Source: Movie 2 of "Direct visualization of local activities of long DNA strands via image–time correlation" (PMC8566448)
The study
The authors film purified bacteriophage T4 DNA (166 kbp, contour length 57 µm) in a propanol–water solution with an antagonistic salt, and use correlation of pixel intensities over time to quantify how the molecules move. There are no cells in the sample.

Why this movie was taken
It is one of a set recorded at 1 mM PPh4Cl, a salt with a hydrophobic cation, to sample different DNA conformations. It is the top-right region of dataset 5, chosen because it contains slightly attached DNA strands. DNA is labelled with the dye YOYO-1 and seen by wide-field fluorescence with a 100x oil objective at about 25 °C. The camera was black and white; the colours were added later, green for high fluorescence and blue for non-fluorescent background. Single panel, 300 x 300 pixels. Recording was at 30 frames per second, but no clock or scale bar is shown in the frames, and the dye may bleach.

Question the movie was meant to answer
How do the shape, position and contacts of the labelled DNA change over time, if at all?

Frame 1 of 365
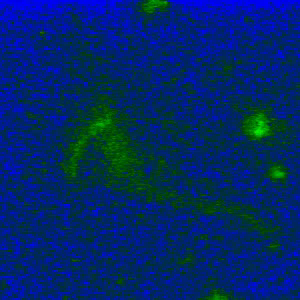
The system is purified T4 phage DNA, a 57 µm polyelectrolyte with no proteins or cells to organise it. Its shape reflects a balance between thermal bending, repulsion between phosphates, and attraction to the solvent, ions and glass. In ordinary aqueous buffer, such a molecule is a loose, constantly fluctuating coil. Here propanol weakens charge screening by water, and the hydrophobic PPh4+ cation probably gathers near the DNA, which could alter its conformation. YOYO-1 slots between base pairs, so its signal roughly reports how much DNA lies in each spot. The movie tests which segments move and which are held.

The DNA starts in at least two states. One strand is extended, forming a narrow, curved arm that is brightest at its upper bend, where segments may overlap or lie in focus. A broader, hazier limb descends from this bend and seems to continue as a faint trail, perhaps because that DNA is moving or lies above the focal plane; whether it is all one molecule is unclear. Nearby, two compact spots, one larger and brighter, hold DNA in a small area, consistent with coiled or condensed molecules or fragments. A single frame cannot show which parts are attached; the sharper arm is a candidate.

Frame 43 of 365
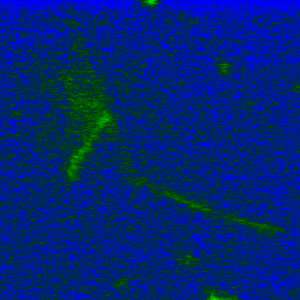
Attachment is now separating the DNA into held and free populations. Over about 1.4 s at the recording rate, the short arm keeps both its upper bend and its lower end nearly in place while the stretch between them bows and straightens, as thermal bending or gentle flow would do to a segment held near both ends. The broad limb thins within about 0.1 s to a thread running from the bend to a fixed kink in the long trail. From that kink a thin strand flexes and then pulls nearly straight, its far end shifting little. A second thread, with about the same signal per length, continues beyond the bend in nearly the same line. Both threads persist, so bend, kink and far end are probably successive contacts along one molecule, with the brighter arm crossing or folded at the bend.

From about 0.1 s the arm blurs into a haze for roughly 0.2 s. As it sharpens, a small compact free molecule appears beyond it and leaves; it may be the DNA that broadened the limb in frame 1, passing by without capture.

The larger compact DNA is also free: it moves toward the strand, spreads, briefly brightens and becomes a haze that crosses the bend. It is therefore more likely a flexible coil, also changing focus, than a rigid condensate. Lasting contact is not shown.

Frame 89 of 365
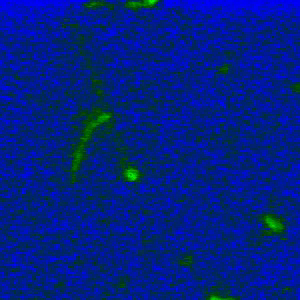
The long DNA strand has very probably snapped, and its two halves have recoiled onto separate contacts. It stays continuous for about 0.23 s. Then, between two successive frames (about 0.03 s), a gap opens across roughly a third of it. The nearer half coils up at the kink within about another 0.1 s, and the farther half near its outer end within about 0.2 s. After a brief dip, the summed signal of the halves is within about 20% of the intact strand's, so most of the DNA has been gathered into less area rather than lost. A stretched polymer recoils this way because coiling restores its entropy; poor solvent or PPh4+ may help compact it. YOYO-1 is known to promote light-induced strand breaks [PMC6868158], a likely trigger here, though separation of two overlapping molecules cannot be excluded. In another recording of the same study, a held strand also parts mid-length and recoils to both ends.

Both spots then change shape but stay in place for about 1 s, so they are tethered. The thread still joins the nearer one to the bend, strengthening the case for continuity. The short arm kinks sharply in the frame of the break, perhaps by coincidence, and keeps flexing between its held ends. The diffuse coil left the bend without lasting attachment, supporting a passing molecule.

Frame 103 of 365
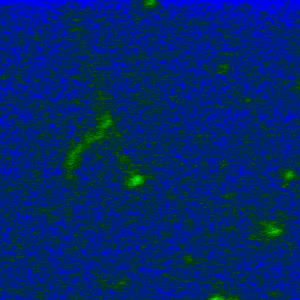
The recoiled DNA has settled into fluctuation around its anchors: over about 0.5 s there is no re-extension or further break. The farther half, compact at first, spreads sideways into a short streak by about 0.25 s, then gathers and turns diffuse near where it began. Such a reversible excursion fits a flexible coil held at one or a few points and driven by thermal motion, rather than a rigid condensate.

The short arm likewise bows, straightens and takes on an S-shape while its ends shift little. Faint threads run from its upper bend both away from the arm and toward the nearer compact half, so three limbs seem to meet there. T4 DNA is linear, so this implies overlapping molecules or a folded one. The brighter arm could be a doubled-back loop, though blur from faster motion or defocus could also dim the threads.

A separate small DNA spot enters beside the farther half, probably free; it makes no visible contact.

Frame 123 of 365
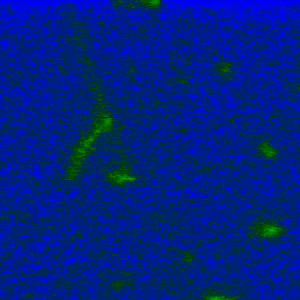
The nearer half of the broken DNA is loosening, showing that its compact state is a reversible coil rather than a collapsed globule. It stays compact for about 0.5 s, apart from one brief stretch and regathering in the first 0.2 s. Then, within about 0.13 s, it opens into a dimmer sideways streak whose bulk lies nearer the short arm. Spreading the same DNA over more area, perhaps with some leaving focus, explains the dimming; bleaching would not reshape it this abruptly.

The outer end of the streak stays close to the old kink, and the faint thread to the bend recurs throughout. This half is therefore probably held at one loose contact and by the thread, with the rest of its length free to spread.

The short arm still flexes between held ends, and the thread beyond its bend becomes easier to trace. The farther half changes shape in place, while the small separate DNA travels away from it and then partly back. That reversal, not shared by its neighbours, favours free diffusion over steady flow.

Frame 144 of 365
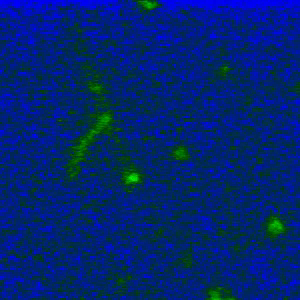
The broken strand's nearer half has coiled up again, completing a compact–open–compact cycle and supporting reversible fluctuation of a tethered molecule. Within about 0.13 s the streak gathers. The coil then shifts about and ends as a small bright spot farther from the short arm. The thread to the bend is traceable through most of this and at times looks nearly straight, so this half is probably restrained by the thread plus a contact of its own.

The farther half elongates, tightens and rounds up around one place. The short arm straightens and bows between held ends. DNA briefly gathers in the thread beyond the bend, perhaps as slack or a fold.

The small free DNA, assuming it is one molecule, leaves the farther half and crosses toward the nearer one, fading and then sharpening, probably through focus changes. A fainter spot moves similarly, so I should revise my preference for pure diffusion: weak flow may contribute. The held coils do not follow, consistent with tethering and slower fluid near glass.

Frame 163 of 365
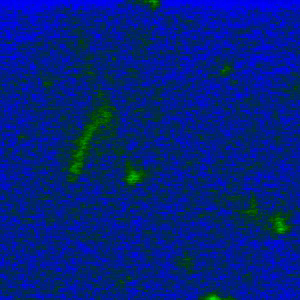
Tethered and free DNA now meet without visibly binding. Over about 0.6 s, a diffuse coil approaches the farther half from its outer side, touches or overlaps it in projection, then separates and fades on the side facing the nearer half. The farther half tightens and elongates but stays near its anchor, so any contact was too weak or brief to hold. Repulsion between phosphates would oppose sticking, though the two may simply have passed at different heights. This coil travels roughly the way the earlier free DNA did, adding support for weak flow on top of diffusion.

That earlier DNA spreads into haze, and a faint patch later lies beside the nearer half. The nearer half then briefly lengthens along its thread and recoils within about 0.1 s, either by its own fluctuation or with the passing coil superimposed.

The short arm kinks and bows between held ends. The DNA gathered beyond its bend disperses, favouring transient slack over a stable fold.

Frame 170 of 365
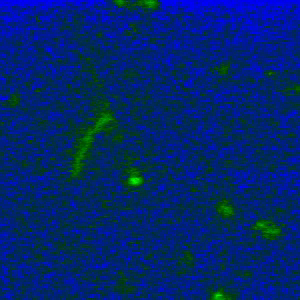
The farther half is loosening around its tether while the free coil beside it moves clear, which supports my earlier reading that their contact did not bind them. Over about 0.23 s the farther half goes from compact to a broader, dimmer streak. Its bulk shifts toward the nearer half while its outer edge moves little, as expected if a coil held at one or a few points lets slack spread by thermal motion. Its momentary two-lobed look may come from motion during line readout, so I would not call it a second break.

The free coil widens the gap and alternates between diffuse, drawn-out and compact shapes, so its earlier fading was temporary unfolding or defocus. Its travel fits weak flow plus diffusion, but the nearer half does not follow: it stretches sideways, then tightens into a bright spot almost in place.

The thread to the bend reappears faintly, and the short arm straightens, kinks and bows again between held ends.

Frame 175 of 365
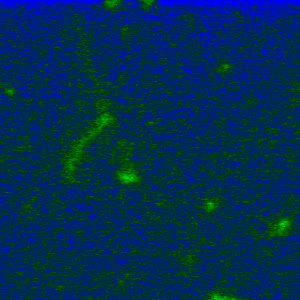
The farther half of the broken DNA has regathered, confirming that its two-lobed look was not a second break. Within one frame (about 0.03 s) the streak becomes a single bright coil. Over the remaining 0.13 s it shifts away from the nearer half and lengthens slightly, so its slack swings to both sides of the tether, as thermal motion would produce.

The free coil moves the opposite way, toward the nearer half, brightening and fading as it goes. Neighbouring molecules moving in opposite directions argue against simple drift of the whole view and fit a free molecule beside a held one.

The nearer half first shines as a tight spot, and its brief dark centre is probably display overflow rather than a DNA toroid. It then spreads toward the short arm and dims. The thread to the bend sharpens and blurs again, strengthening the case for one continuous molecule. The arm kinks sharply, straightens and bows again, its ends shifting only slightly.

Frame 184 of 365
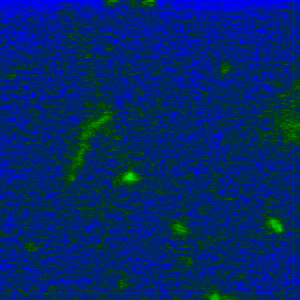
The contrast between held and free DNA sharpens over about 0.3 s. The free coil leaves the farther half further behind and heads past the nearer half rather than straight at it. It advances in uneven steps, with a quick sideways move near the end, as expected when weak flow is combined with Brownian motion.

The farther half swings its bulk back toward the nearer half and tightens into a bright, short rod, another reversible fluctuation around its tether. The nearer half stays compact, and the thread to the bend fades, which could be defocus and does not show a break. A small DNA spot on the far side of the bend flickers in shape without travelling, so it is probably a stuck fragment.

A broad haze of DNA appears beyond this spot and grows over the last 0.1 s or so, probably a large free coil drifting in out of focus; it touches nothing yet. The short arm bows, straightens and kinks again between held ends.

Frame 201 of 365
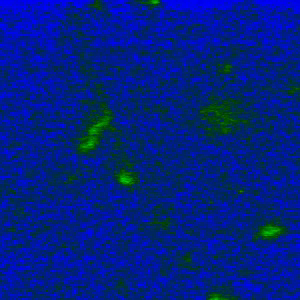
The short arm has very probably lost its lower hold, so thermal bending and entropy now pull it in toward the bend. For about 0.37 s it bows and straightens between held ends as before. Then, within 0.1 s, the lower end retracts, leaving a shorter arm with a bright tip where DNA has gathered; it stays short for the next 0.1 s. The upper bend barely moves, so that anchor survives. Detachment from the glass or a cut near the anchor would both do this. A faint speck near the old end could be a remnant, but is close to noise.

The nearer half swings away from the arm, then back as the arm shortens, possibly by coincidence, and its thread to the bend persists.

The haze proves to be a large free coil. It enters drawn out, then rounds and becomes diffuse while moving toward the bend, supporting weak flow plus diffusion. It passes the stuck fragment without visibly binding. The smaller free coil fades, while the farther half lengthens around its tether.

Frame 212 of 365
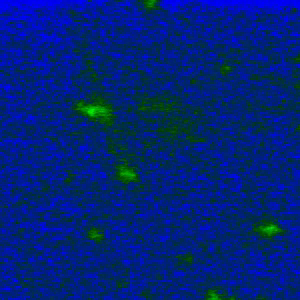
The short arm now behaves like a DNA segment held only at the bend, which supports the loss of its lower hold. Over about 0.37 s its free end swings around the bend, away from its old anchor, while the arm shortens into a compact, brighter patch. Thermal motion and entropic recoil explain both, as nothing now holds the far end out. The speck near the old anchor persists and briefly brightens, so I now favour a cut or partial tear that left a stuck remnant over clean detachment, though an unrelated fragment is possible.

The threads to the nearer half and beyond the bend recur, so the bend still holds. The nearer half spreads, tilts along its thread and regathers; the farther half stretches and tightens in place.

The small free coil probably passes the nearer half as a dim haze, then sharpens beyond it, suggesting that its fading was unfolding or defocus. The large coil travels similarly, spreading as it nears the bend, which supports weak flow; no binding is visible.

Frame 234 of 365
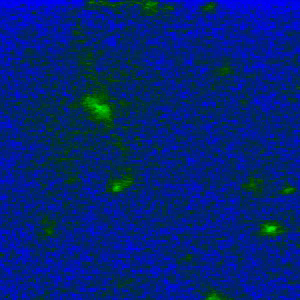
The large free coil has probably passed the tethered strand without being captured. Over about 0.73 s its haze moves from beside the bend across the thread, then a diffuse patch appears on the opposite side. Meanwhile the thread looks thicker, most likely because the coil overlaps it, although slack fed out from the nearer half could contribute. That half dims and spreads as this happens, then regathers into a streak with a bright tip, slightly farther from the bend. Its thread persists, so tension and thermal motion are shifting a loosely held coil.

The former short arm never re-extends: its DNA lengthens, tightens into a bright spot and lengthens again at the bend, as expected with one hold left. The speck near its old anchor remains faintly visible, favouring a stuck remnant.

The small free coil fades and reappears farther along the same course as the large one. Another free DNA travels roughly that way, strengthening the case for weak flow. One or two more appear beside the farther half, which only changes shape around its anchor.

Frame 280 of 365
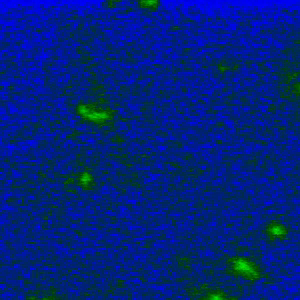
The nearer half of the broken DNA has lost its compact, held form, probably by coming away while another molecule lay beside it. For about 0.6 s of this 1.5 s interval it flexes near its contact, with the thread to the bend intermittently clear. A small free coil then approaches from the farther half's side, and by about 0.9 s it lies against the held coil. Unlike earlier passers it lingers for about 0.4 s, showing as a tail whose position shifts, and the two together are brighter than the held coil alone. They merge into a dim, broad patch, and within about 0.1 s one compact spot is moving away past the old site. The thread stays, faintly reaching that site with no coil there.

The departing spot starts from the held coil's position and carries a similar signal, so the nearer half itself probably tore free or was cut, while the other coil left focus. The reverse, with the free coil moving on, is not excluded. The pause is the best candidate so far for contact between molecules, but overlap at different heights would look the same.

DNA at the bend lengthens, tightens and reverses its tilt in place, as one remaining hold allows. A large, bright free coil enters beside the farther half and passes without visibly joining it, elongating as it travels the same way; the farther half stays tethered.

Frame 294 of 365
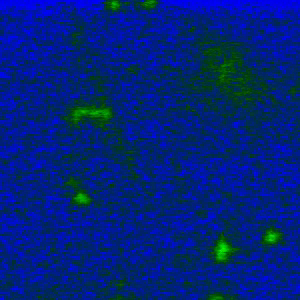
A second large free DNA coil drifts in and comes to overlie the stuck fragment beyond the bend. The fragment holds its place while the haze spreads over it, and by about 0.47 s the haze is brightest there. This could be the start of contact or only overlap at different heights; the first large coil passed without binding.

No compact coil reforms at the nearer half's old site, but the faint thread from the bend still ends there, with much the same signal as before. The compact DNA was therefore probably lost rather than unfolded along the thread, and the contact that held it survives. The compact spot beyond does not keep its earlier speed: it wanders slowly, mostly away from the bend, so flow alone does not carry it. It may be slowed near the glass or briefly held.

DNA at the bend stretches, arches and flattens, its outer end swinging most, as expected with one hold. The large bright coil tightens and then lengthens while drifting toward the broken strand; the smaller coil beside it shifts far less, consistent with tethering.

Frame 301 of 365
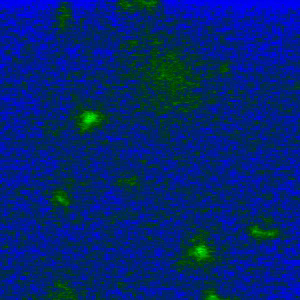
The DNA comes apart at the bend: both threads that ran from it are lost almost together, the second clear disconnection of a taut strand. At first both are still traceable. By about 0.1 s the thread toward the nearer half's old site has left the bend and shrunk into a small patch at that site. The thread beyond the bend withdraws the opposite way, its freed end retreating as a short streak toward the edge of the field, and by about 0.2 s both paths are empty.

The two threads had equal signal and lay nearly in line, so this is best explained by one stretched molecule breaking at or near the bend, each piece recoiling toward an outer contact. A light-induced cut or rupture under tension could both do this. The patch is then thread DNA still anchored at the old site.

The flattened DNA at the bend pulls into a bright, compact coil within about 0.07 s of the start and keeps its own signal, so it still has a hold there; release of the threads' pull may have helped it recoil.

The second large coil stays brightest over the stuck fragment for about 0.1 s, then moves on toward the bend without capture. The large bright coil and the compact spot shift the same way, supporting weak flow plus diffusion. The farther half stretches into a curved streak around its tether.

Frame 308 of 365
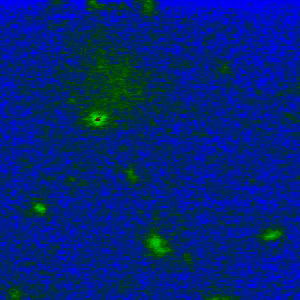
The DNA at the bend goes through a full open–close cycle around its one hold, so the compact state in my last note was brief. Within one frame (about 0.03 s) the coil opens into a short rod, then bends and looks two-lobed. Over the final 0.1 s it gathers into its tightest, brightest form, with a core that probably overflows the display scale. Thermal motion and entropic recoil are enough to explain this. The second large coil also comes alongside at that point, so its overlapping haze may add signal; its bulk stays separate, and binding is not shown.

That coil, the large bright coil and the small compact spot all travel the same way, the spot roughly half as fast. This fits weak flow, probably slower near the glass, plus diffusion. The stuck fragment holds its place. The nearer half's dim remnant only reorients near its old site, which supports a surviving anchor, and the farther half tightens from a curved streak into a short rod around its tether.

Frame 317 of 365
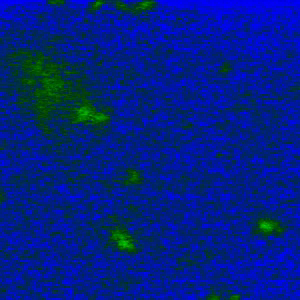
The second large coil has crossed the DNA at the bend and left without visibly binding. Over about 0.2 s its haze overlies the bend, and by 0.3 s it lies mostly on the downstream side while the bend DNA stays behind. Overlap at different heights, helped by phosphate repulsion, would explain this.

Meanwhile the bend DNA opens from its tight coil into a crooked shape, then a flat streak, and ends two-lobed with its bulk shifted slightly downstream. Thermal motion around one hold is enough, though flow or the passing coil may have pulled on it.

The small compact spot speeds up and leaves the field, so its earlier slowness was temporary rather than a fixed property of a layer near the glass. The large bright coil passes the nearer half's remnant, tightens for about 0.03 s or slightly longer, then lengthens and moves on; no lasting link is clear. The remnant, the stuck fragment and the farther half keep their places, the last tightening and loosening around its tether.

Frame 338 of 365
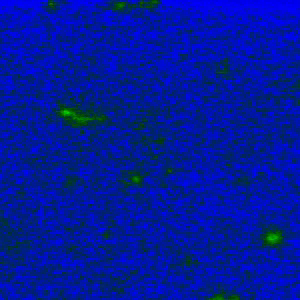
The DNA at the bend now stretches downstream from one hold, the shape expected of a tethered polymer in weak flow. For about 0.25 s it stays short. Then its free end swings out within about 0.1 s, and the molecule stays drawn out for the remaining 0.35 s or so, only partly shortening at the end, while its upstream end barely moves. Most of its signal lies at the free end, trailing from a thin stem. In other tethered DNA, tension is greatest at the anchor and vanishes at the free end, so slack coils there. This sustained bias weakens my earlier reading that thermal motion alone was enough.

The second large coil leaves the field downstream. The large bright coil first tightens, then within about 0.3 s becomes drifting haze and fades, through unfolding, defocus or both. A fainter coil enters between the bend and the nearer half's remnant, briefly sharpens and disperses into specks. The remnant and stuck fragment hold; the farther half turns and ends compact near its tether.

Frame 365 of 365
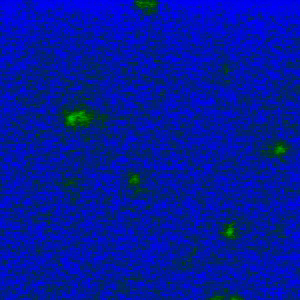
The farther half has probably come off its tether, leaving fewer held pieces of DNA as the movie ends. For about 0.7 s it mostly turns, tightens and shifts slightly downstream near its old site. Over the last 0.2 s it moves quickly downstream toward the nearer half's remnant, well beyond its earlier swings, and its old site is left empty. Failure of the contact or a light-induced cut would both do this, though a thread too faint to see could still hold it.

The DNA at the bend does not stay fully drawn out. It is already shorter within about 0.1 s, re-extends briefly at about 0.4 s, and then shortens again into a broad, bright coil. Its upstream end keeps its place, so the hold survives. Such alternation fits a balance between weak flow, thermal motion and entropic recoil; large extension swings are known for other tethered DNA in shear flow [PMC12377632].

The faint coil that seemed to break into specks regathers and leaves downstream, so that dispersal was unfolding or defocus. Another free coil enters upstream. The remnant and stuck fragment keep their places. Overall, surface contacts set position, while thermal motion, weak flow and loss of holds reshape the strands.

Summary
T4 DNA here is a flexible charged polymer. Thermal motion coils it, surface contacts hold it, and weak flow probably carries whatever is loose. Assuming 30 frames per second, the movie lasts about 12 s. At first, a short arm bends between two held ends, and a long thin strand runs in line through the arm's upper bend and a fixed kink to a far contact. Beyond the kink the strand very probably snaps at about 1.7 s; its halves recoil within about 0.2 s into bright coils that spread and regather in place. At about 6.5 s the arm loses its lower hold and shrinks toward its upper bend. At about 9 s the nearer half's coil probably comes away while another coil lies beside it, leaving the thread. At about 9.8–10 s both threads leaving the bend are lost together and recoil in opposite directions. From about 10.8 to 11.2 s the bend DNA is drawn out downstream, then shortens and lengthens around its hold. The farther half probably leaves its anchor in the last 0.2 s. Free coils pass throughout, with no lasting capture seen.

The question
The movie answers partly. Shape changes are clear: extended DNA becomes compact (frames 50–57), compact coils open and close reversibly (103–144, 301–308), and the arm shortens (194–201). Held pieces keep their positions while free coils travel, mostly in one direction (201–234, 308–317). Connections fail one by one: mid-strand (50–51), at the arm's lower end (195–198), probably at the nearer half (271–274), at the bend (294–301) and probably at the farther half (359–365). Contacts between molecules are not resolved: overlaps at frames 144–163 and 294–317 end in separation, and one coil lingers about 0.4 s beside the nearer half (260–271), but wide-field images cannot show whether molecules touched. Strand continuity and cut versus detachment stay uncertain, and without a scale bar I give no distances.

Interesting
Two threads of equal signal, nearly in line, vanish within about 0.2 s (294–301). One taut molecule breaking at the bend explains this best. Confidence is high for the loss, moderate for a single molecule. YOYO-1 is known to promote light-induced breaks [PMC6868158], but nothing here reports the cause. Varying light dose and adding oxygen scavenger should change the break rate if light causes it.

Anchors may outlast the DNA they hold. A speck stays near the arm's lost end (200–365), and a patch of recoiled thread stays at the nearer half's site (297–365). Confidence is high that both persist, moderate that the speck is a torn remnant.

Passing coils are not captured, even when overlapping held DNA (294–317). PPh4+ at 1 mM may not make DNA sticky, or the coils pass at different heights. The lingering coil at 260–271 is the best exception to examine. Two-colour DNA with depth-resolved imaging, across salt concentrations, would distinguish these.

Held DNA trails downstream with most signal at its free end (326–337), then pulses around an unmoved hold (338–365). It could report local flow and tension. Confidence is moderate; tracer beads and controlled flow reversal would test it.

